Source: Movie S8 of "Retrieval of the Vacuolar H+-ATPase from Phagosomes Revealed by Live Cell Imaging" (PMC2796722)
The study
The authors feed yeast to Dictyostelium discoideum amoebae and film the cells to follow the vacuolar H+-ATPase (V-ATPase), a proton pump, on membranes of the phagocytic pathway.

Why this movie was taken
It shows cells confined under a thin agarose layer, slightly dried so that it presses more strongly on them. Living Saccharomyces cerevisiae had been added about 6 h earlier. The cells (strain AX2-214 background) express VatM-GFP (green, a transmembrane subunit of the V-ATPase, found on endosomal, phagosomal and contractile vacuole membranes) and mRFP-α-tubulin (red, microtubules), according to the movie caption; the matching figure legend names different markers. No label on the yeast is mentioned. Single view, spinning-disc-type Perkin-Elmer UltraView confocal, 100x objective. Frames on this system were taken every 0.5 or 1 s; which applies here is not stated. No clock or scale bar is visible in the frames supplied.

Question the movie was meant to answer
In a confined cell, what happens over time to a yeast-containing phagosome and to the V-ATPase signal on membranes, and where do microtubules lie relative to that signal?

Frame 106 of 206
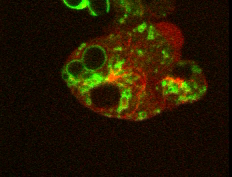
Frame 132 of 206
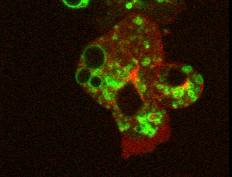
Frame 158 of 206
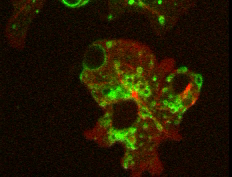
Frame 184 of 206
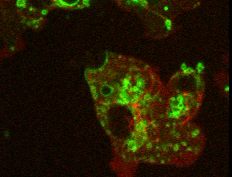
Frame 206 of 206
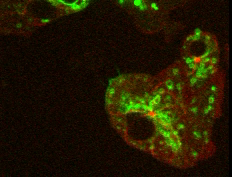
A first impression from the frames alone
The phagosome opens while it still carries the pump, and VatM becomes part of the cell margin. The smaller lobe opens at 151-153 and the larger at about 176-180. Both leave VatM-lined cups or strips, and VatM still lines that side of the cell at 206. In other work the pump is normally removed before exocytosis. Release under pressure therefore seems to bypass retrieval, exposing the prey with the degradative membrane still in place. VatM stays on the side of release rather than visibly spreading round the outline. Slow diffusion, clustering, a local barrier, or vacuole membrane just beneath could each explain that.

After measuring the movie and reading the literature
Squeezed amoeba expels yeast with proton pump attached
When a squashed amoeba tries to crawl away from a pinned yeast cell inside it, the food compartment opens to the outside while its wall still carries a label for the acid pump, leaving a labelled patch on the cell edge, as the source paper itself reports.

The first reader saw a real event, and the authors made this movie to show it. In 2 of 2 events that could be tested (this movie and S9), a VatM-positive yeast phagosome opens to the outside with VatM still on its wall and leaves a patch on that side of the cell. Nothing in these movies tests the cause, membrane continuity or pump activity directly: there is no membrane marker, z-stack, FRAP or unloaded comparison.

The large lobe stays within about 3 px from frame 1 to 173 while the amoeba moves around and finally away from it. Along its inner wall the green peak is 76 at frames 150 and 170 and 74-78 at 178-186, after full opening, against 42-50 in the cytoplasm behind. In S9 the corresponding peak falls from 81-85 to 55 at opening, so VatM is not always kept in full. At frame 206 the release edge here reads 26-50 and the right-hand edge 4-10.

The timing needs correcting. The large lobe's outer wall fades from about frame 134 and is almost gone by 143, with the thin red cytoplasm over it. The small lobe opens at 151-153. The large gap partly refills at 172-174, then opens fully at 177-178. Tilt could explain the earlier gap, and S9 opens steadily without a pause, so I do not claim stepwise release as a rule.

The early margin line is continuous with the former phagosome wall, and a weak green strand projects outside the body at frames 190-198. From about 196, bright compartments collect beneath, so late edge values are mixed and I could not see the decline the authors describe.

In the S5 control the phagosome loses VatM first, and its opened cup barely exceeds cytoplasm (18-23 against 14-18) beside bright neighbours. S10 and S11 use green FITC-yeast and cannot test this.

Release precedes full removal of the pump, but 'bypasses retrieval' is too strong: a vacuole buds off beforehand, and the authors report quick retrieval afterwards, over two thirds in 75 s in S9. They call it premature exocytosis, describe this very cell, show it in Fig 5A and count 14 cases. Fig S4 argues against a contractile vacuole source. The finding is correct in outline and already published.

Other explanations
(1) Marginal signal is only vesicles or contractile vacuole just below the membrane. Against: the cup line is inherited from the phagosome rim with the same peak, a strand lies outside the body, and the authors saw no contractile vacuole marker on the phagosome or its vacuole in such an event (Fig S4). For: from about frame 196 bright compartments lie under the patch. Untested: z-stack or TIRF. Sole cause of the patch at all times 0.05; contributor after 196, 0.9.
(2) Focus or tilt, not opening. Against: green and red are both lost on the outer side, then the cup flattens and leaves; S9 opens in the same way. For: gradual fade at 134-143 and partial refilling at 172-174. Whole event 0.02; the frame 137-174 stage alone 0.45.
(3) Ordinary exocytosis with overexpressed VatM leaking. Against: in S5 the same VatM-GFP is stripped before release, though that is one event. 0.03.
(4) One-sidedness from slow diffusion or a barrier, versus removal faster than spreading. Not separable here; the authors favour rapid retrieval.

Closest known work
PMC2796722 (opened; source paper): same cell, event and explanation. Left over: the order of lobe opening, the pause, and the weak outside strand.
PMC5900056 (opened, passages only): Cryptococcus in Dictyostelium; VatM is recruited and removed before exocytosis, with a second escape route when constitutive exocytosis is blocked. Same: normal removal before release. Different: no pressure-driven release with a VatM patch in the passages read.
PMC5450189 (search abstract only): Mroh1, WASH and exocytosis after lysosome neutralisation; normal retrieval, not this event.

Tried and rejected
Edge bins centred on a hand-chosen point slipped off the patch in early frames and mixed in vesicles; not used for the patch. The 30-degree edge sectors failed: the mask leaked in S5 and merged neighbouring cells in S9. Replaced by radial cup profiles (S5; S9). The automatic search for green outside the cell picked up the cell edge; replaced by row profiles. Circle fits before about frame 115 in a check drifted off target; refitted in a check. No patch decline was measurable at 182-206; with vesicles gathering there this neither supports nor refutes the paper's statement. The stepwise opening did not repeat in S9.

